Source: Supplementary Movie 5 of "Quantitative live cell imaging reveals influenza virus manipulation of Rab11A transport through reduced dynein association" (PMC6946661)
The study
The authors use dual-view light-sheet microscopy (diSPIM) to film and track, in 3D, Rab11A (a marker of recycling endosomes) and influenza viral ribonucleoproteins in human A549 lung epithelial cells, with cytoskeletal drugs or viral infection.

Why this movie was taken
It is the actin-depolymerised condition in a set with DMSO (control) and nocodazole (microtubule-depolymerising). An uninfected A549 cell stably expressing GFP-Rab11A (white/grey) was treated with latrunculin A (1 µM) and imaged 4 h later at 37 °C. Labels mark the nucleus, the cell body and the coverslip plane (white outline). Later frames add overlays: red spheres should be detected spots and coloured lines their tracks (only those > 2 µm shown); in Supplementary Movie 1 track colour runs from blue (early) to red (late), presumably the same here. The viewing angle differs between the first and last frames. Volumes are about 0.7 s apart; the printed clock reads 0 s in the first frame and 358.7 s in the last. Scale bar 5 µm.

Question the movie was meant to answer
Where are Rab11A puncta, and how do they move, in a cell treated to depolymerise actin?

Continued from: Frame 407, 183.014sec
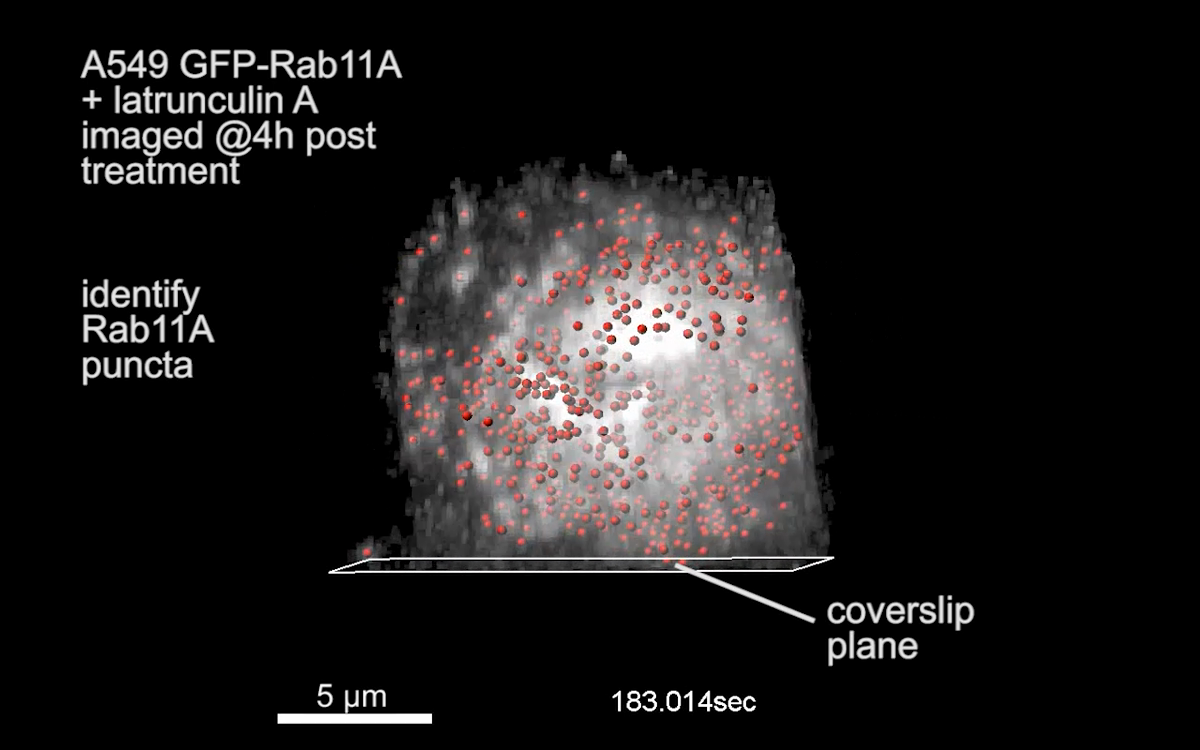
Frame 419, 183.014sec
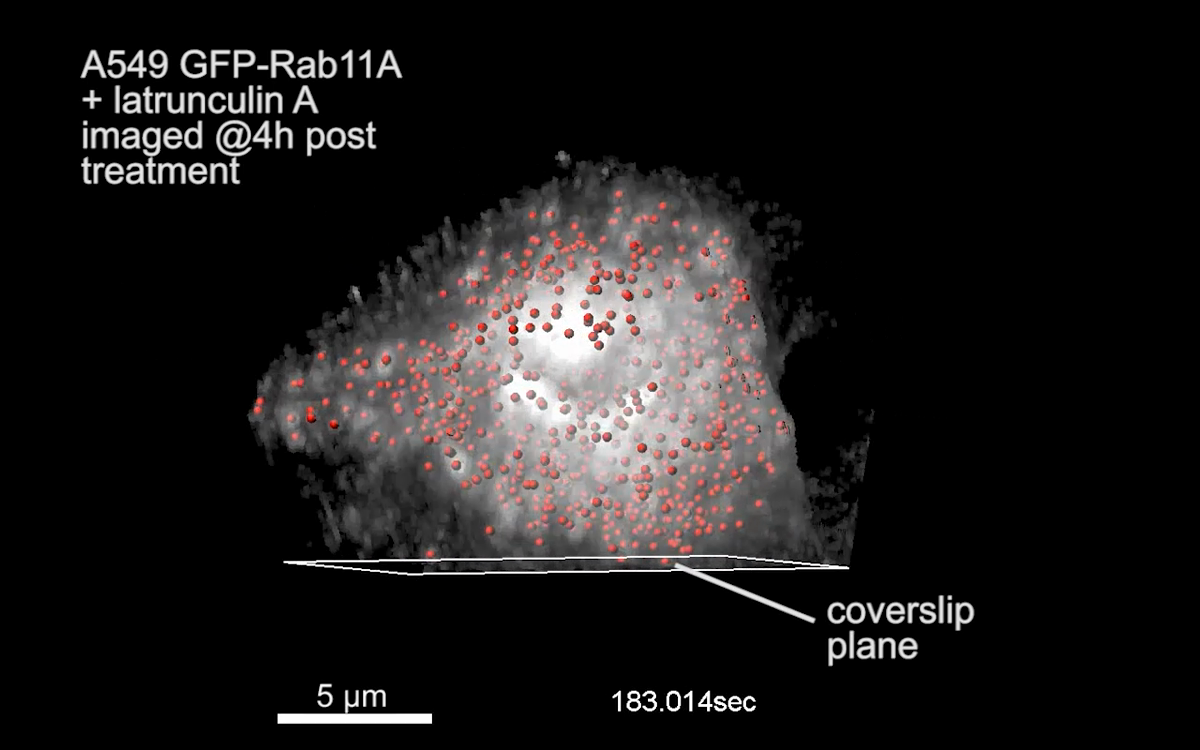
The cell does not change here, because the clock still holds at 183.0 s, but the new angle shows where its carriers sit. Many of the detected endosomes that seemed to cover the second Rab11A group separate from it as the view turns, and lie in the cytoplasm leading into the side lobe. The carriers therefore form a continuous population from near the central concentrations to the lobe's end, about 10 µm from the main compartment. They occupy a band roughly 4–7 µm above the coverslip, with few detections in the dim region beneath.

Microtubules running from the cell centre into the lobe could probably supply such a band without actin, but passive spreading or placement before the drug would look the same. The lobe is cytoplasm that reaches the edge of the imaged volume, so its taper partly follows the cut and its true end is not seen.

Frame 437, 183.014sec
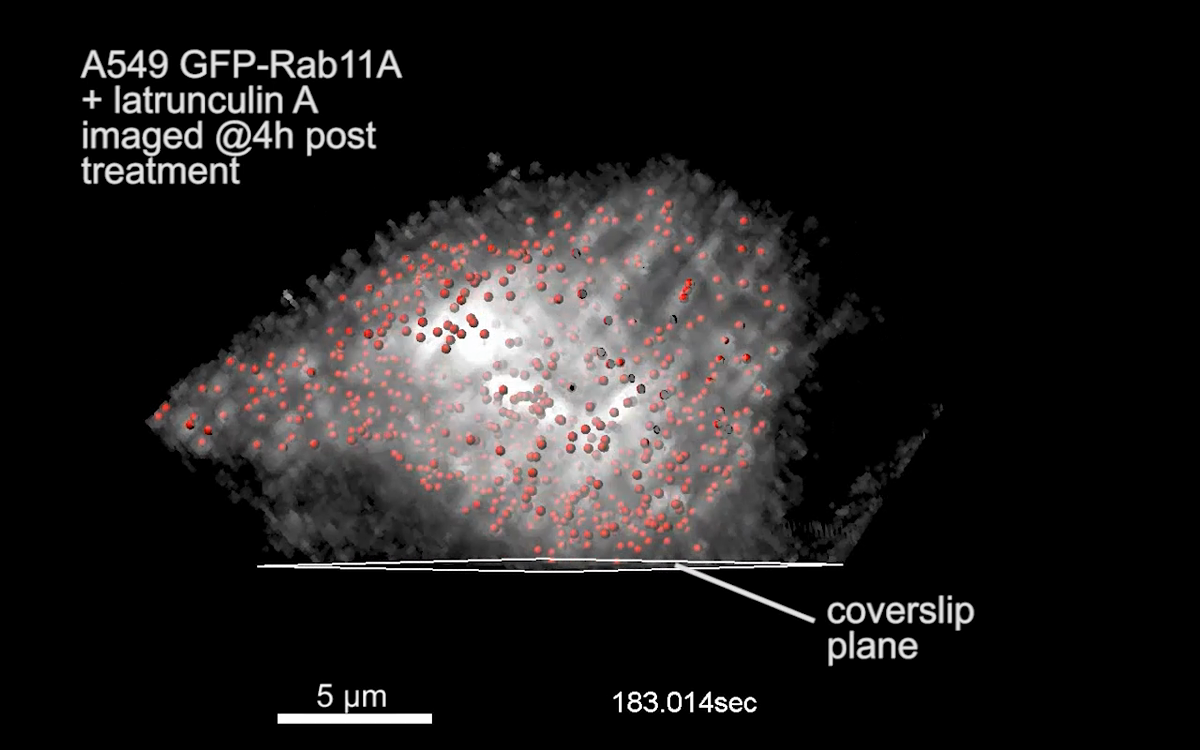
The cell is still held at 183.0 s, so nothing is moving, but the new angle shows more of how its central Rab11A store is built. The main compartment remains compact, whereas the second group opens into a shallow V about 5 µm across, with detected endosomes along it. In projection the two now lie roughly 4 µm apart, which is a minimum for their real distance. The second group is therefore probably a spread array of carriers or recycling membrane rather than a second round centre, perhaps following microtubules or the nuclear surface, neither of which is visible here. Because the group changes from compact to divided with no time passing, its outline alone cannot prove that its endosomes rearrange.

Carriers still fill the cytoplasm continuously into the side lobe and remain sparse in the dim region beneath it, so that scarcity is not just a viewing effect.

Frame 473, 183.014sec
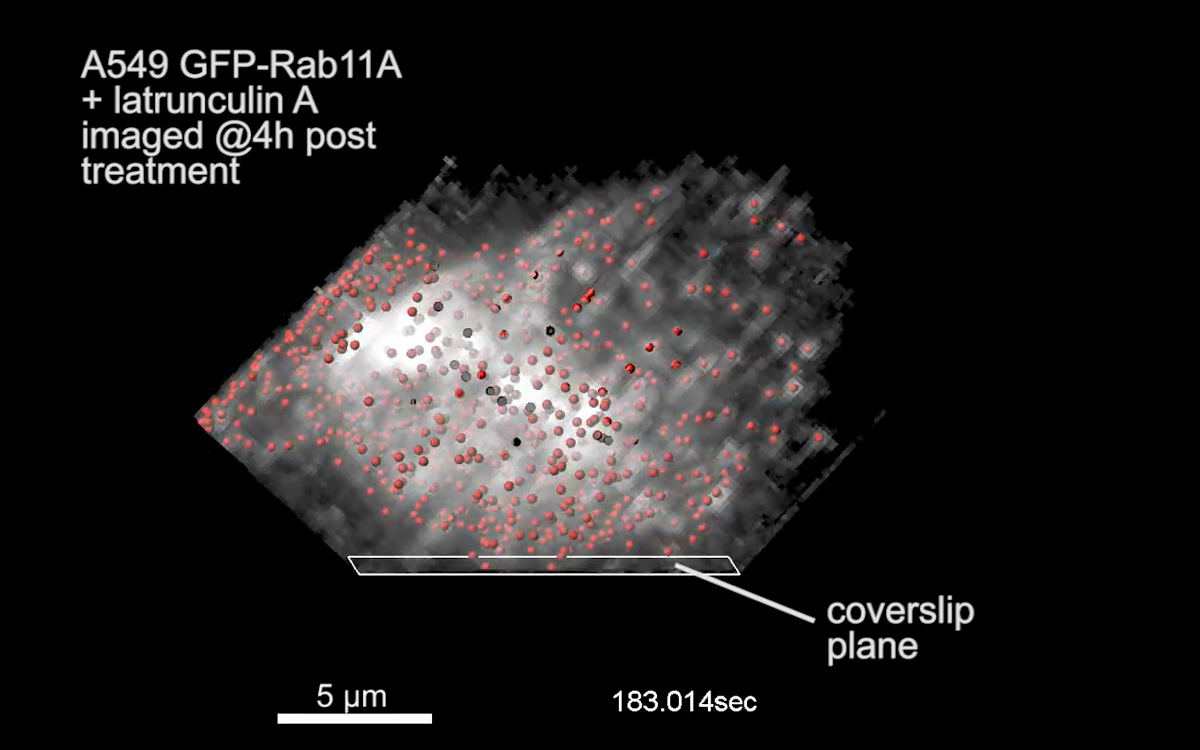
The cell is still held at 183.0 s, so nothing is being transported, but this angle shows that its central Rab11A store is less like two separate balls than it seemed. The main compartment broadens from about 3 to nearly 5 µm, while the V-shaped second group narrows into an oblique bar. Together they form an almost continuous band descending toward the coverslip, with centres about 5 µm apart in projection. The cell may therefore hold its recycling membrane in a curved or sheet-like array, perhaps laid out along microtubules or around the nucleus, although axial blur contributes to its breadth.

A knot of detected endosomes that covered the main compartment slides to its outer side, so these are probably neighbouring carriers rather than part of its core. The view is now close to the starting one, with the labelled nuclear end again opposite the lobe, and detections remain sparser over that end. The side lobe is bounded by two straight edges meeting at a corner, set by the cropped volume rather than by the cell.

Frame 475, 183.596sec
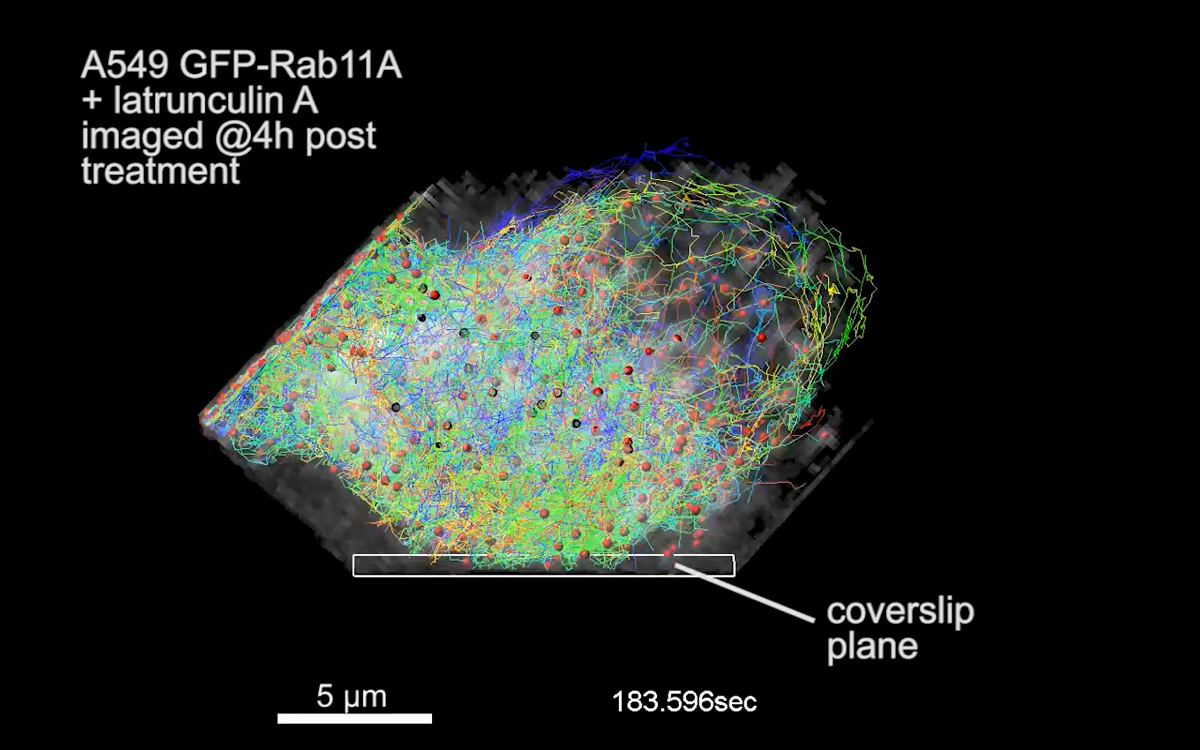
The cell's Rab11A endosomes do move after latrunculin treatment. Tracks passing the 2 µm filter fill the central cytoplasm, the side lobe and the region just above the coverslip. They carry early and late time codes together, so they describe movement over minutes, not over the 0.6 s since the last volume. Many central paths are short and zigzagging, fitting confined motion or brief, reversing microtubule-motor runs, though linking errors among crowded endosomes would look similar. Microtubule transport is a reasonable guess: in other cells, fast Rab11-dependent viral ribonucleoproteins persisted in cytochalasin D but not in nocodazole (PMC9262236).

At the end labelled nucleus at the start, longer paths curve around the rounded margin of a dim interior, so carriers there are probably skirting the nucleus through thin cytoplasm. An early bundle about 6–7 µm long lies at or beyond the present upper edge, so the margin may have shifted, or these may be edge detections. Fewer spots now are probably a display filter, not endosome loss. Tracks stop along a curved boundary beneath the side lobe, where the signal also falls, so that lower margin is probably a real cell edge while the straight outer edge is cropped.

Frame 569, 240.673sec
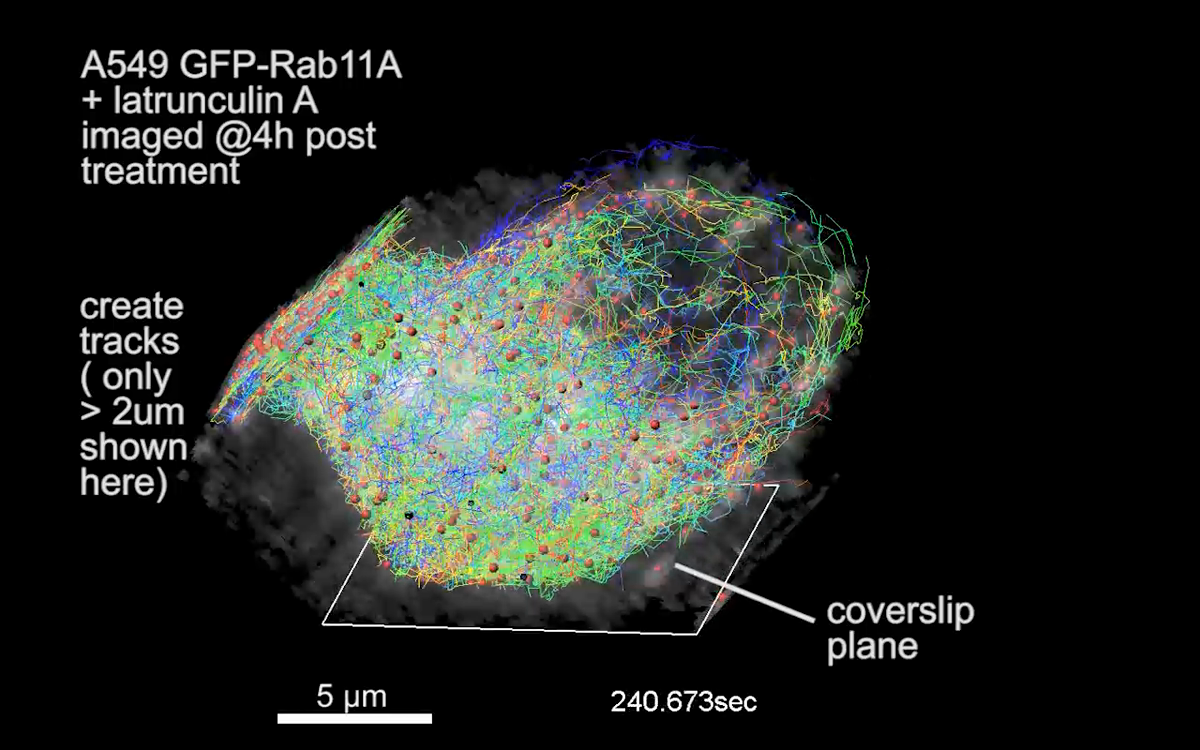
The cell keeps its Rab11A movements arranged around a sparse interior. As the view tilts, long curved paths still ring a dim region about 7 µm across, with fewer paths across it, so this is a real obstacle, most probably the nucleus labelled at this end at the start. Carriers may follow microtubules around it without needing actin, but the crowded tracks do not separate motor-driven runs from diffusion or linking errors. The central Rab11A store stays bright over these 57 s, and detected endosomes remain scattered rather than gathering into fewer aggregates.

At the lobe's straight edge, the tilt reveals a thin sheet of spots and tracks lying on one flat face. These are probably carriers caught where the imaged volume ends, so they should not be counted as cortical transport. The path pattern barely grows, so the tracks probably cover the whole recording, and movement during this interval cannot be separated from the rest.

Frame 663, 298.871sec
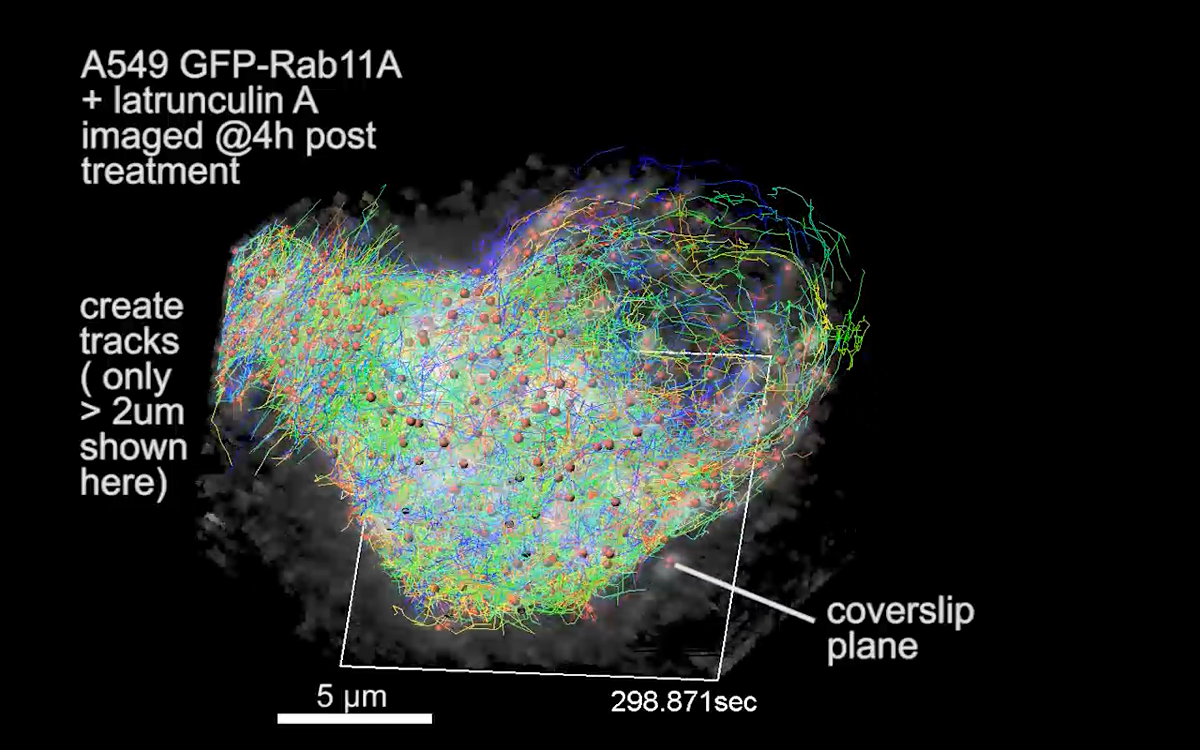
The cell keeps its carriers arranged around the same sparse interior for another 58 s. The dim region stays roughly round and rimmed by curved paths as the view tilts, as expected of a nucleus wrapped in thin cytoplasm. The central Rab11A store stays bright, so the treated cell neither disperses nor collapses it.

At the lobe's outer end, the thin sheet opens into a broad patch about 5 µm across, crowded with detected endosomes and nearly parallel tracks. This suggests that the cytoplasm continues past the imaged volume. The tracks' shared direction could reflect aligned microtubules, but position errors at a cut face would look similar, and crossing paths elsewhere show no such order.

A tangle only 1–2 µm wide at the opposite margin passes the 2 µm filter, so the filter probably counts total path length. Displayed tracks therefore include confined movement as well as long-range runs.

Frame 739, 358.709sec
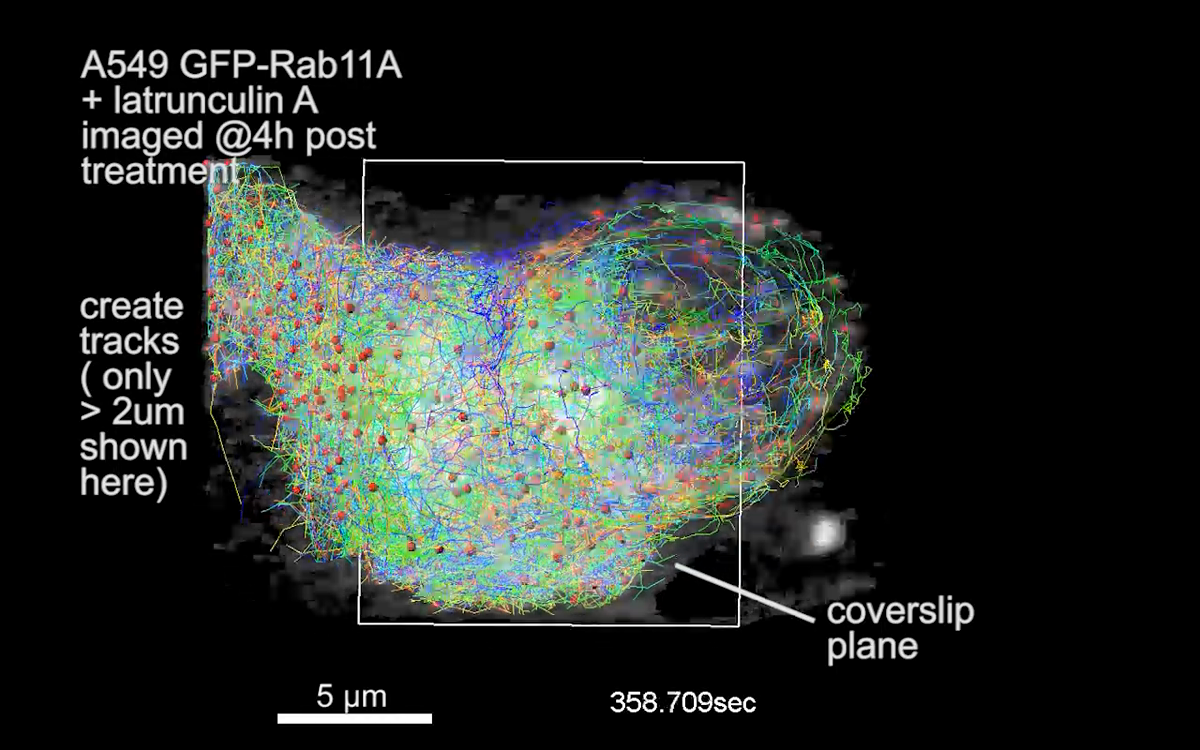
The cell ends the recording with its Rab11A endosomes still scattered widely and its central store unmerged. Seen almost perpendicular to the coverslip, the store forms two bright areas about 4–5 µm apart, beside a rounded, sparse end rimmed by curved paths. The nucleus therefore lies to one side and most of the Rab11A-bearing cytoplasm to the other, as at the start. Microtubules probably support the movement, but the movie gives no speeds.

A branching line of early-coded tracks opens between the bright areas as the view turns. Carriers probably used this route early on, though a drifting surface could also end its tracks. The lobe's tracks, nearly parallel before, look crisscrossed from this angle, so their order was largely view-dependent and is weak evidence for aligned microtubules.

A bright body about 1 µm wide comes and goes just outside the cell: it brightens from about 343 to 347 s, is absent from 349.5 s to about 356 s, and is back by the end, with no track. It is probably debris or extracellular material moving in and out of the imaged volume, not a Rab11A structure of this cell.

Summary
Rab11A marks recycling endosomes, which in other cells move mainly along microtubules, with actin and myosin V acting mostly near the cortex. At 0 s, 4 h into latrunculin A, this cell holds its labelled nucleus at one end, in a dome about 13–14 µm tall, and most of its Rab11A at the other: an intense mass beside the nucleus, probably the pericentrosomal recycling compartment, with many puncta throughout the cytoplasm. That layout lasts to 358.7 s. Within it, endosomes rearrange within seconds (from about 5 s onward), by more than the turning view explains. By 97.7 s more than 300 detections can be distinguished, including in a lobe that runs to the edge of the imaged volume. While the clock holds at 183.0 s, turning the view shows carriers from near the coverslip to near the top, and a store made of two linked bright regions. From 183.6 s, tracks covering probably the whole recording fill the cytoplasm and curve around the sparse nuclear end. Microtubules could sustain this, but neither filament is labelled.

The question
The movie answers location well: a dense store beside the nucleus plus puncta throughout the cytoplasm, sparser over the nuclear end. It also shows that puncta keep moving. The fine pattern changes more in 3–5 s of cell time than in an equal turn with the clock stopped. After about 5 s, local similarity falls to about 0.87, as in the DMSO movie, but stays near 0.98 in the nocodazole movie; the faster turning of this view inflates its change, so the match with DMSO is rough. The controls also show what differs. DMSO cells are 8–9 µm domes with Rab11A capping the top, and nocodazole spreads puncta near the base and edges; this cell is taller, with nucleus and Rab11A side by side. Actin loss therefore probably reshapes the cell without stopping endosome movement, although this is one cell. Directed fractions and speeds are not shown, the 2 µm filter probably counts total path length, and linking errors are likely in crowds. In other cells, fast Rab11-dependent viral ribonucleoproteins also survived an actin drug but not nocodazole (PMC9262236).

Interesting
The nucleus sits to one side and the recycling system to the other. Lost actin compression and cortical tension may let the nucleus round up and slip off centre while microtubules keep the endosomes gathered. I am confident of the arrangement, less of the cause; imaging the same cell before and after the drug, with DNA and microtubule labels, would test it.

Carriers follow curved paths around the nuclear end (183.6–358.7 s). Microtubules wrapping the nucleus may guide them, or thin cytoplasm may simply confine them. I am fairly confident of the pattern, but not of the cause. Labelling microtubules, then adding nocodazole with latrunculin, would separate these.

The central store is two bright regions 4–5 µm apart, joining into a band from some angles (183.0 s). It could be a recycling sheet, or carriers around two microtubule-organising sites. I am confident of the separation and unsure of its meaning; centrosome and Golgi markers would test it.

Early-coded tracks cluster at one margin and between the bright areas (358.7 s). An early route may have closed or the margin may have shifted, but drift or bleaching could also end the tracks. My confidence is low. A membrane label, drift correction and bleaching controls would test this.

